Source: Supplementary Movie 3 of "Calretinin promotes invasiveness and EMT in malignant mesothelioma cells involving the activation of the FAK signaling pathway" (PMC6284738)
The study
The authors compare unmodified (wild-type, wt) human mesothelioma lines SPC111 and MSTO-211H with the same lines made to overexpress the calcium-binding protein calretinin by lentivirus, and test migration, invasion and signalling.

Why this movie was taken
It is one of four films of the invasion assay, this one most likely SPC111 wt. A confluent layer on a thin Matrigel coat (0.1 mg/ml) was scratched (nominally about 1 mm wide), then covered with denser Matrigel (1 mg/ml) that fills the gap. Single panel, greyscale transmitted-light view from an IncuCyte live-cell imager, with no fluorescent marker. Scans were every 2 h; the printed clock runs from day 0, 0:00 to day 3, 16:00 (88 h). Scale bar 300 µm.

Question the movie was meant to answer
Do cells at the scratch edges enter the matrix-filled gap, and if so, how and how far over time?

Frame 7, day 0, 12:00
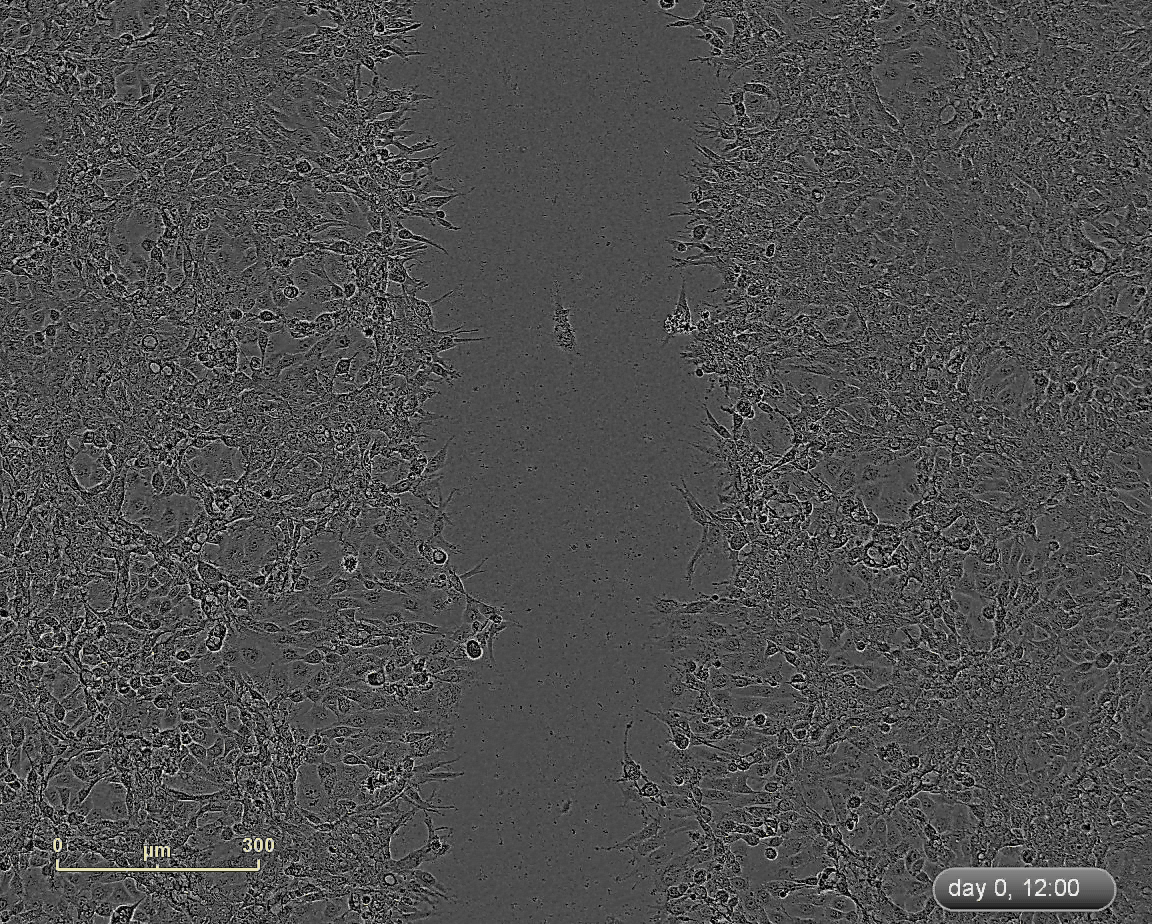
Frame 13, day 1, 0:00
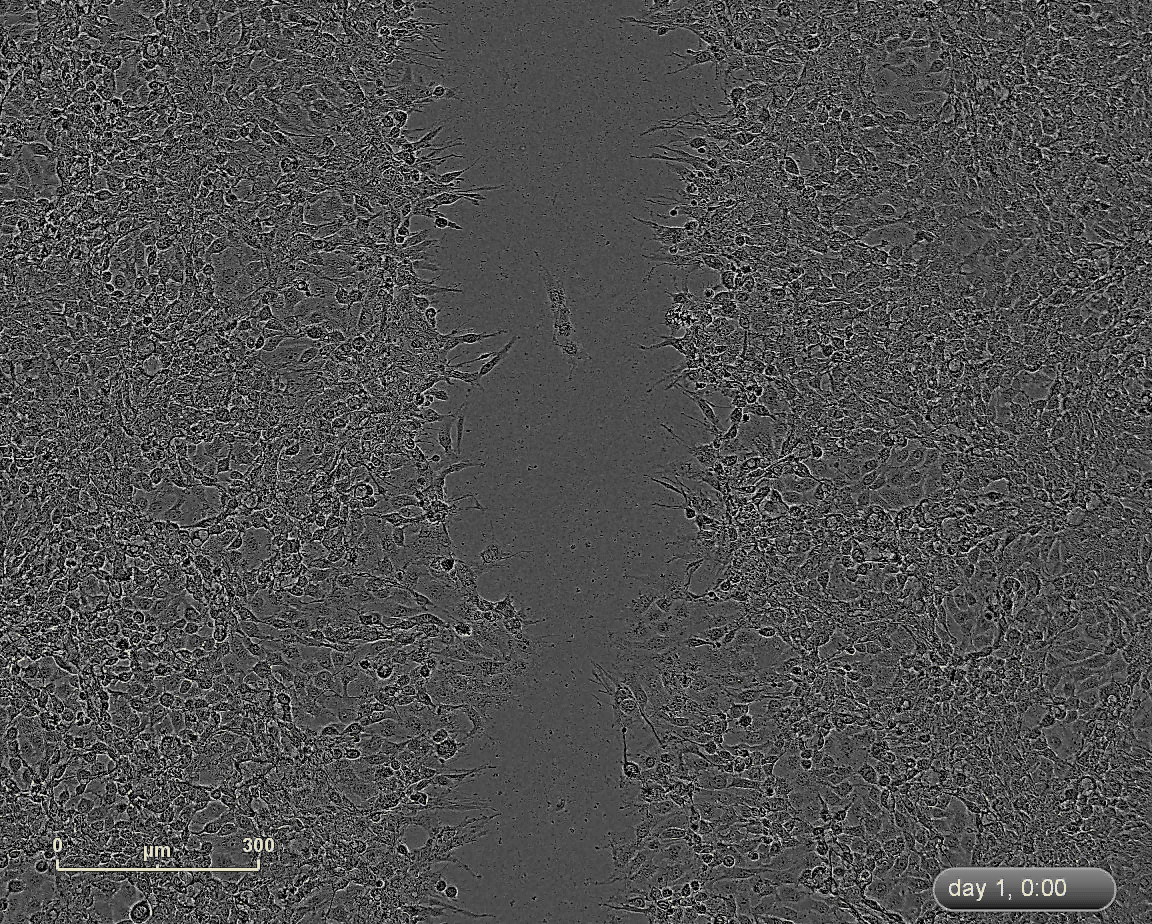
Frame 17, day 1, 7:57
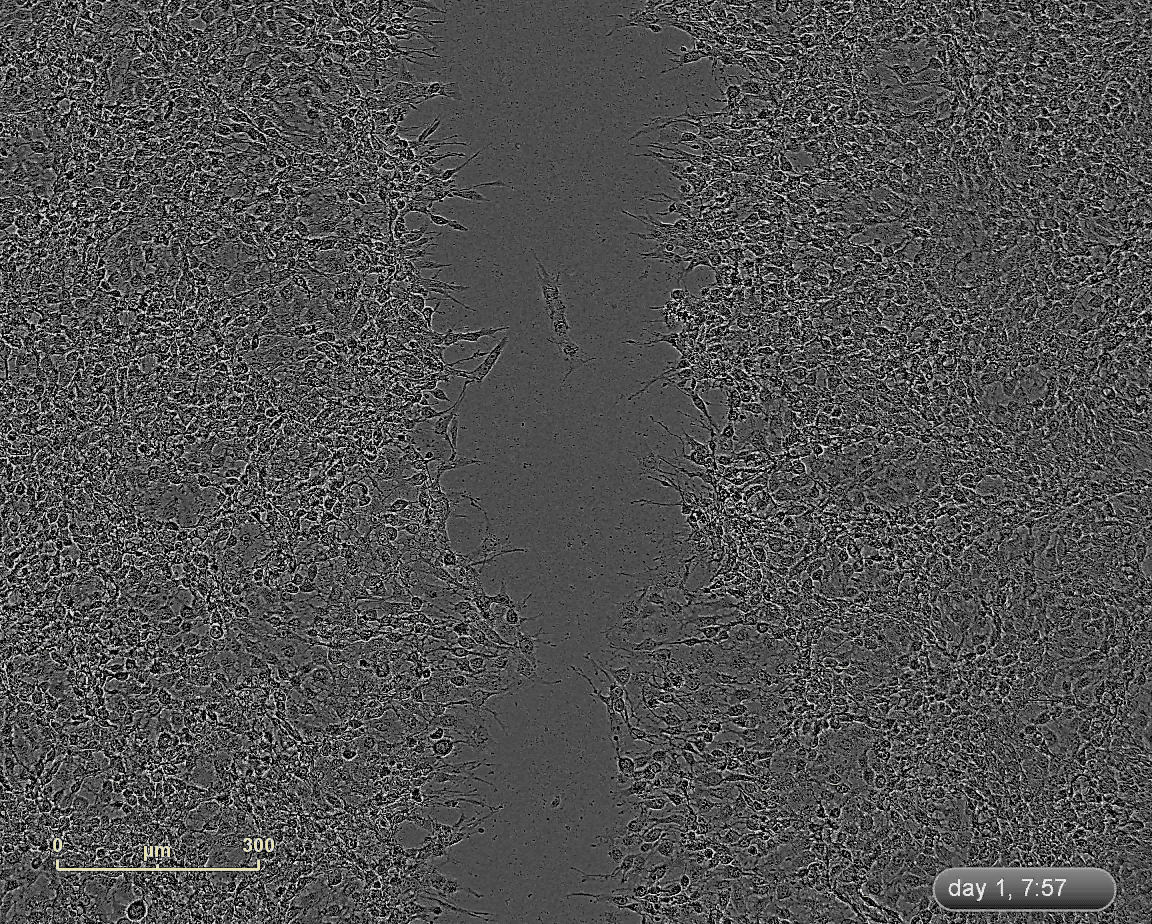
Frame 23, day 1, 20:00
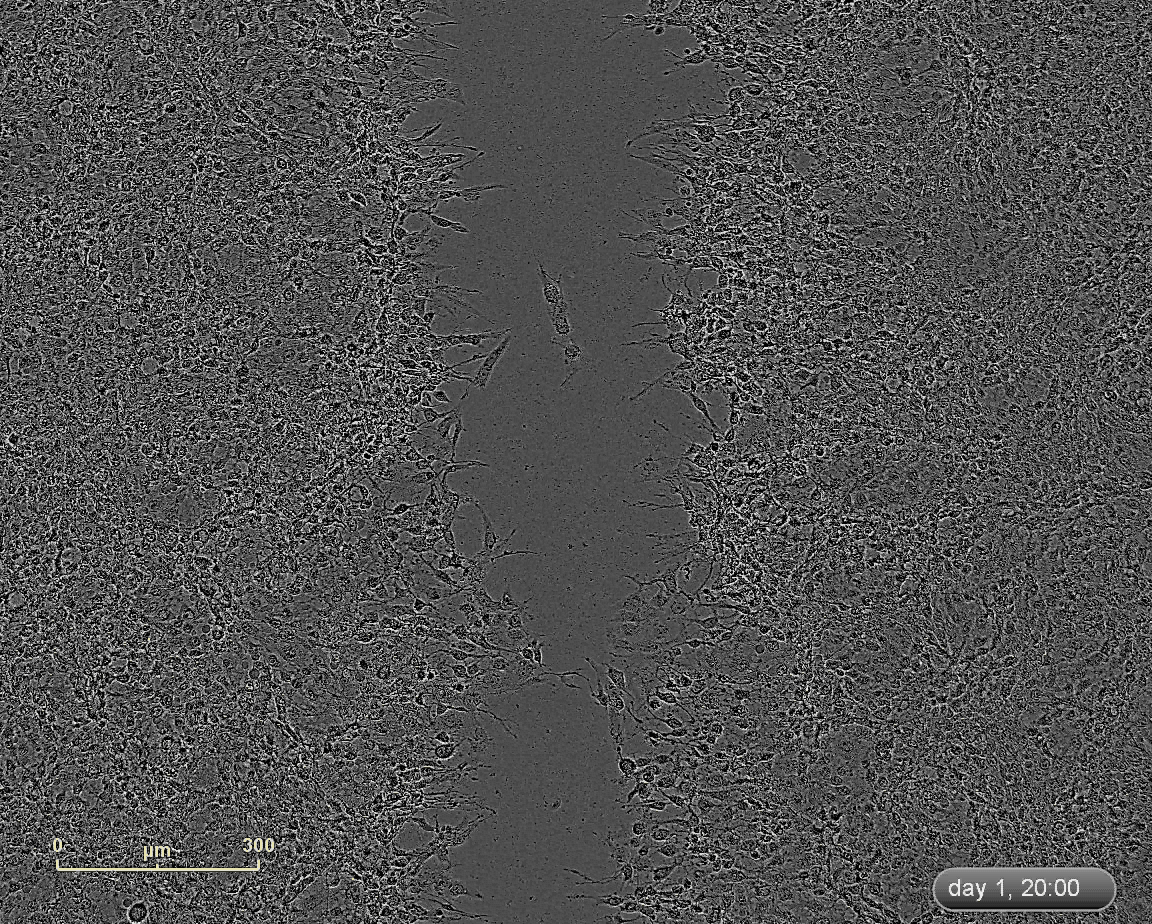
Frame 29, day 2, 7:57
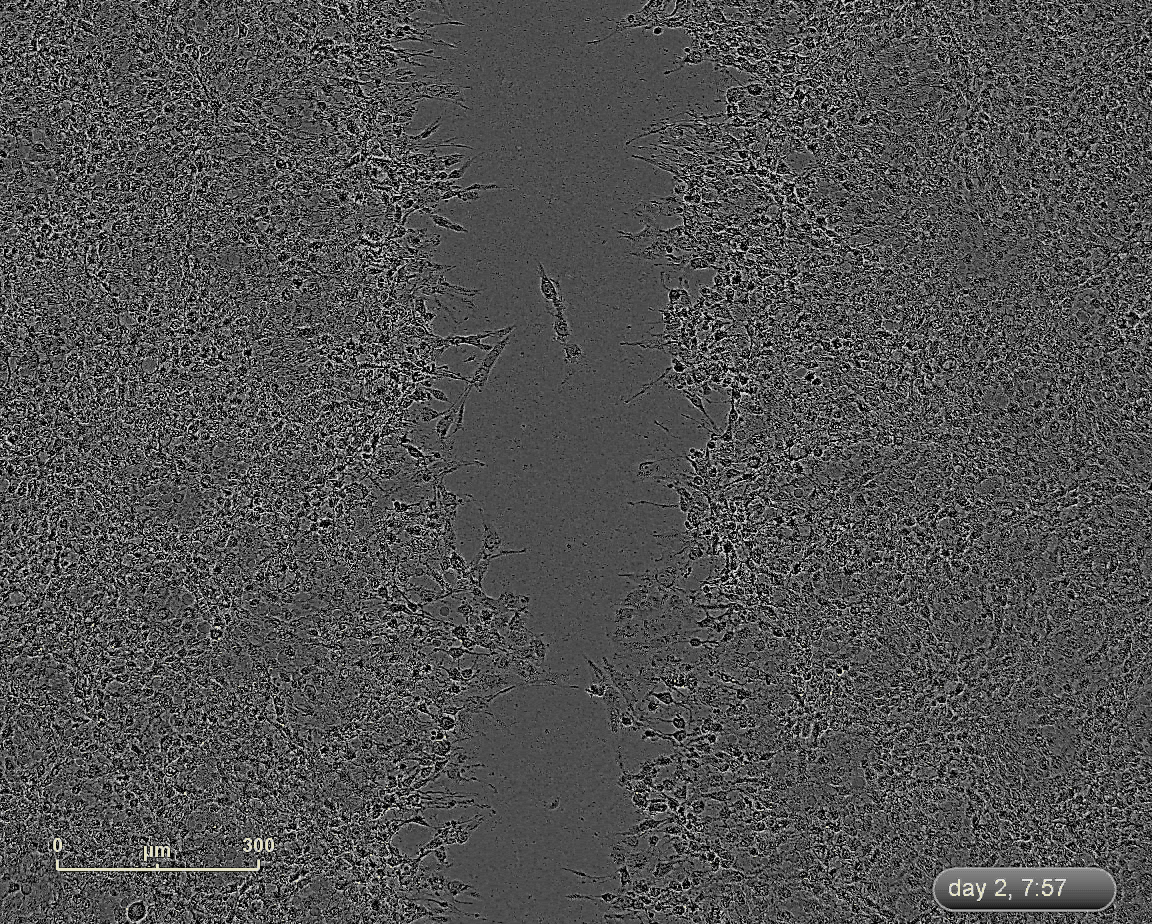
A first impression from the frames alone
The sheet interior and the invading front lose mobility in the same hours while edge protrusions stay active. The sheet's cell pattern is first remade between 2 h scans, then becomes nearly fixed at about frame 18, just as both margins almost stall (notes 3 and 4). Edge cells go on reshaping thin processes for many more hours. A plain invasion block by the gel should stop the margin but need not freeze cells hundreds of µm behind it. Jamming by crowding would freeze the sheet, but not the isolated mid-gap cells, which also barely travel. Inference: either a culture-wide drop in cell body motility spares protrusion, or two separate brakes (jamming in the sheet, gel resistance in the gap) happen to act together. The background asks only how far edge cells go and does not predict a bulk transition.

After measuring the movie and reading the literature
Whole culture stops moving, then cells shrivel
In both unmodified mesothelioma movies the cells behind the wound stop moving in about the same hours as the wound edge stalls, and the cells later shrink or turn granular, so the failure to fill the gap may partly reflect a failing culture, although no test of cell health was made.

Cause is untested: no movie reports pH, nutrients, viability or density.

The pixels bear out the main observation. After registration, sheet tiles matched between 2 h scans at 0.23-0.27 early and 0.85 by frame 18, chance being 0.19. Patterns then lasted 24 h. The gap narrowed from 546 to 263 µm by 36 h and stopped. All depths slowed together, gradually over about 20-34 h. Gap speckle is steady through frames 11-18, so focus is an unlikely cause.

Two supporting points are weak. Process turnover in frames 18-30 only modestly exceeds the late level. The one isolated group tracked moved under 5 µm, but scarcely travelled before. One premise is wrong: the gel covers the sheet too, not just the gap.

What follows matters more. By frame 45, 15 of 16 margin segments show withdrawn processes or condensed cells, and at least 6 show pale blebs (by eye, unblinded). In s003, probably MSTO wt, the sheet also slows, the gap stalls, and the sheet turns granular and fixed near 50 h, although rising background noise leaves some room for focus or debris.

Neither presumed CR movie freezes for good. s005 peaks at 0.50 then declines. In s002 the sheet slows to 0.60 with the gap still closing, then abruptly moves again: 16 µm/2 h between frames 23 and 24, with a 12 px plate shift. Gap cells stay sharp while changing shape and position. Re-feeding is one reading; the substrate speckle also changes (0.51 to 0.29), so gel disturbance is another. Methods passages mention neither.

I favour a whole-well, probably environmental, decline in 2 of 2 presumed wt movies (about 0.5), over jamming plus gel resistance (0.25) or the covering gel alone (0.12). Jamming does not predict the late shrinkage; ungelled wt wells, however, show no confluence loss to 160 h.

The paper plots the wt plateau and slight re-widening (Fig 1C) but, in the passages read, not the sheet arrest or deterioration. Reversible arrest of dense sheets (PMC9371707) and jamming (PMC5990758) are known. This is a new case of a known kind. It does not overturn the calretinin result, which a 20-22 h Boyden assay and gel-free scratches support independently.

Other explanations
R1. Two brakes, crowding in the sheet and gel in the gap (about 0.25). For: sheets become dense; wt cells close gel-free scratches in 38 h (SPC111) and 16 h (MSTO), n=6 (Supp Fig 1C); s002 shows sheet slowing and edge advance can separate. Against: predicts neither the late shrinkage nor the s002 remobilisation.

R2. One brake, the overlying gel (about 0.12). The gel covers the sheet as well as the gap (Supp Methods text and scheme), so the first reader's premise that gel should act only at the edge is wrong. For: s002 speckle change fits gel loss. Against: the sheet moved freely under the same gel for about 20 h; s005 never freezes under gel; late shrinkage unexplained.

R3. Edge blocked first, sheet stalls for lack of space (about 0.07). Against: all depths slow together; s002 slows with space still opening.

R4. Focus, upper-texture or registration artefact (about 0.05). Against: steady gap speckle in frames 11-18, gradual change, resolved margin cells also stop, and low values in the dense s005 sheet show the measure can see motion. Sheet flow under a static top layer is not excluded without labelled nuclei.

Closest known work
Nearest: PMC9371707 (opened at passages). Confluent keratinocyte sheets in 96-well plates are nearly static, and serum re-exposure after serum depletion makes them move for many hours. Same: reversible arrest of a dense sheet, like s002. Differs: deliberate serum withdrawal, no wound, gel or late deterioration.

PMC5990758 (opened at passages). Proliferation raises density until a migrating sheet jams and its front slows. Same: joint slowing. Differs: no gel, no deterioration.

PMC6873109 (opened at passages). Same group and assay at 0.6 mg/ml Matrigel; calretinin knock-down lowers gap invasion, control MSTO cells almost close it by 50 h. Differs: widths only.

PMC11148168 (abstract only, a check, not opened): local hypoxia in standard culture.

Left as new: only that this published assay's two presumed wt movies show sheet arrest, edge stall and later shrinkage in one well.

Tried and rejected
Raw correlation without registration: jitter-dominated. Margin and centroid tracking of isolated cells in a check: jumped between objects; replaced. Protrusion area before about frame 14: contaminated by sheet, not used. Gap width in s005 after about 34 h and s002 after about 42 h: fails when cells bridge the gap, not used. First fixed-tile run gave no output; rerun as a check. Cell density: nuclei not resolvable. Isolated cells stopping together with the sheet: rejected. Gel acting only at the margin: rejected, it covers the sheet. 'Looks dead' in the first draft: narrowed to shrinkage and granularity, as viability was not tested. Speckle focus test in s002 after frame 25: too few cell-free patches.

